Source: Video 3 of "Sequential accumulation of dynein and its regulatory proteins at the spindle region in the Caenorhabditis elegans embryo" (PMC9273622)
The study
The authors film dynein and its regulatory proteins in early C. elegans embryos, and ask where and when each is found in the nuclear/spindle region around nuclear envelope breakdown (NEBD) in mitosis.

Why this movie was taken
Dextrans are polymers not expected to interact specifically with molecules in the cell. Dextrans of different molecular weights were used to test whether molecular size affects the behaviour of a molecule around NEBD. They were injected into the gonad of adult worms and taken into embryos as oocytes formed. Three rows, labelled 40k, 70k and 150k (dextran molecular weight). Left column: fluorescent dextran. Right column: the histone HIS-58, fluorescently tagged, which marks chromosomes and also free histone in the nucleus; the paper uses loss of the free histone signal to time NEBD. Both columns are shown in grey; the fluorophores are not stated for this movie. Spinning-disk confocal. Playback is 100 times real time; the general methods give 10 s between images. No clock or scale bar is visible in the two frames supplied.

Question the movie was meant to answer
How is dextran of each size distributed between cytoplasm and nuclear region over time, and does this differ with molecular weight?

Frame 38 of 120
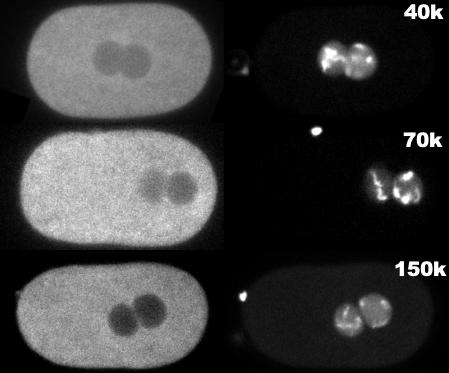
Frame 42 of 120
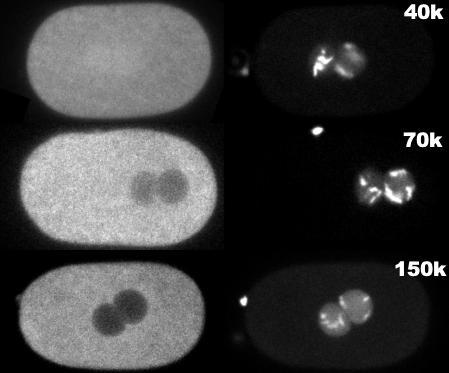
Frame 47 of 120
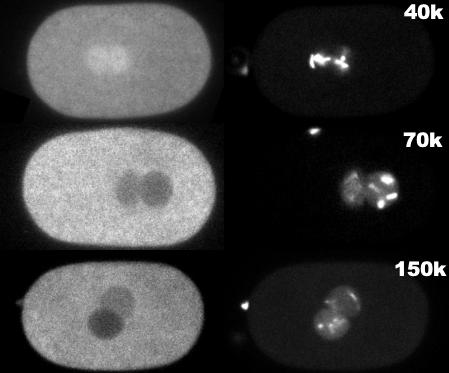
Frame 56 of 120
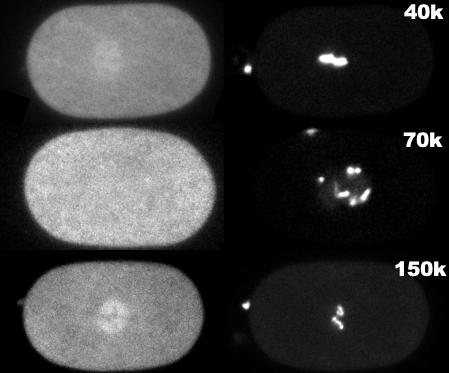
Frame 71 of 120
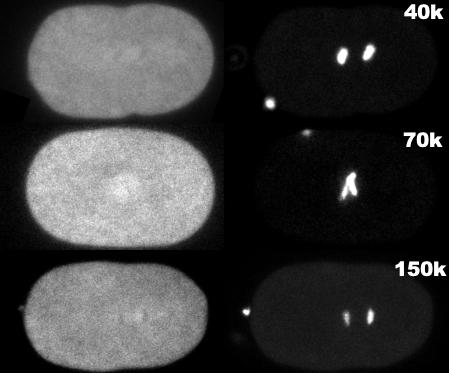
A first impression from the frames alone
Inert dextran of every size overshoots its cytoplasmic level and first takes the shape of the former nuclei. Frames: after reaching parity, dextran rises above the cytoplasm at 40k (42-47), 150k (52-58) and 70k (58-65). At first it fills lobes shaped like the pronuclei (40k at 45, 150k at 52), not a spindle outline. Knowledge: free diffusion alone gives parity. Inference: the former nuclear space has more accessible fluid, probably because remnant envelope and ER keep organelles out. If the size of the overshoot is similar across dextrans, the excluded bodies must be much larger than the probes. A protein enriched here after NEBD need not be binding anything.

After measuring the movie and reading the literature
Dextran collects where the nuclei just dissolved
In three of three filmed one-cell worm embryos, one per polymer size, an injected sugar polymer flowed into the two nuclei as they opened for division, became brighter there than in the surrounding cytoplasm, and spread out again around chromosome separation; the paper already plots this, and the cause was not tested in this movie.

When the pronuclei of a C. elegans zygote become permeable, dextrans previously kept out enter and do not stop at the cytoplasmic level. This is seen in 3 of 3 embryos, one per size. The brightest patch in the former nuclear region reaches 1.36, 1.36 and 1.47 times the surrounding cytoplasm at 40k, 70k and 150k, and an unselected disc on the chromosomes gives 1.21-1.33. Displaced masks stay near 1 during the overshoot at 70k and 150k, and could not be fitted at 40k. Saturation, splicing and bleaching do not explain it.

The shape claim is narrower than written. At 40k the bright region nearly copies the earlier dark pair of nuclei, at every threshold once size is allowed for, then shrinks and turns. At 70k the answer depends on the threshold. At 150k a circle fits as well or better, although there the two nuclei fill in turn: at frame 49 one is above the cytoplasm and its neighbour below. The excess fades around chromosome separation in all three, but at 70k the fall begins well before it.

The source paper reports and plots the enrichment, in 4-6 embryos per size, and shows it in nocodazole. Its authors call it affinity or entrapment. The movie cannot decide the cause, having no organelle marker and no photobleaching test. I favour the reader's alternative, more accessible fluid where organelles are missing, at about 65%. The best support is the paper's own: 3k dextran, small enough to pass pores, is enriched about 1.25-fold in the intact nucleus, and larger dextrans settle close to that after breakdown. That link is inference.

Several results oppose a purely geometric account. PEG and MEX-5 stay below the cytoplasmic level, mNeonGreen falls to about it, and in the nearest paper small proteins equalise while charge alters the outcome. The reader's test by size cannot be made: movie and published curves rank the sizes differently. The caution that modest enrichment need not mean binding is sound, but NUD-2 at about fourfold is far beyond it.

The explanation is already published. A 2024 C. elegans study, opened here, describes a GFP tetramer enriched in the same place, enclosed by ER and dispersing at anaphase, with 1.3-1.4-fold expected from organelle volume. What remains new is a small argument about partition, plus details from single embryos, such as a dark line at 150k that may be membrane between the pronuclei. The finding is real and mostly ordinary.

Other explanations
1. Weak affinity or entrapment (authors' view), about 25% as main cause. For: probe chemistry matters, PEG is not enriched; charge effects in PMC11222656. Against: similar plateau over four dextran sizes, 3k level much the same before and after NEBD. Needs FRAP; untested. A mixture with volume exclusion is plausible.
2. Binding to microtubules or chromosomes: below 3%. Against: persists in nocodazole; dextran lacking at histone sites (Fig S4i legend); the 40k region first lies along the pronuclear pair, not its later axis (1 embryo).
3. Concentration by shrinkage after filling: about 10% as a contributor, mainly to the 40k peak. The 40k region shrinks from 0.97 to 0.66 of the shadow over frames 43-52, but a permeable space should relax.
4. Display, focus or bleaching artefact: below 2% as the source of the overshoot (and multi-embryo curves in Fig S4g). It could affect the size of the ratio, because black level differs between rows.
5. Size-dependent overshoot: cannot be judged. One embryo per size; 150k is highest in the movie but 40k is highest in Fig S4g. The reader's size argument is therefore not tested by the movie.

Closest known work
NEAREST, opened: PMC11222656 (C. elegans, 2024). Tetrameric GFP concentrates in the nuclear volume at nuclear breakdown, enclosed by ER sheets with yolk and mitochondria outside; volume exclusion estimated at 1.3-1.4-fold, 1.2-fold observed. The legend of its Video 10 reports the same in a mitotic embryo from pronuclear meeting on, dispersing at anaphase (I read the legend, did not see the video). Same: place, effect size, dispersal, proposed mechanism. Different: protein not dextran, mainly meiosis, charge and size effects shown.
LEFT AS NEW: only the comparison of 3k dextran before breakdown with larger dextrans after it, as a partition argument, plus one-embryo details (unequal filling times, dark line).
Reported by that paper, originals not opened: dextran enriched in Drosophila (Yao 2012), organelle-excluding envelope in S2 cells (Schweizer 2015), 10 kD dextran twofold in starfish oocyte nuclei (Lenart 2003), tubulin in mitotic C. elegans embryos (Hayashi 2012).
PMC7544505 (opened): envelope between the pronuclei, with a gap forming at metaphase; a candidate for the dark line.
PMC12495482 (not opened, abstract opening only): ER excluded from the C. elegans meiotic spindle.
PMC9273622 (opened): the source.

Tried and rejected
Nuclear shape in all sizes: robust to threshold only at 40k; depends on threshold at 70k; not supported at 150k. My first version called 70k simply not shown; a check makes it ambiguous instead. Even at 40k the match weakens with the frame-40 shadow. Size dependence: not usable. Whole-core percentiles are raised by shading, so local rings and displaced masks were used; the latter could not be fitted at 40k and read above 1 at 70k before entry. Separate-lobe filling: seen at 150k only; at 40k the lobes cross 1 together within a frame, and 70k is unclear because the region drifts. Brightest-spot tracking in Movie S1 LIS-1 was caught by anterior shading before frame 29. Chromosome separation tracking at 40k sometimes included a polar body.

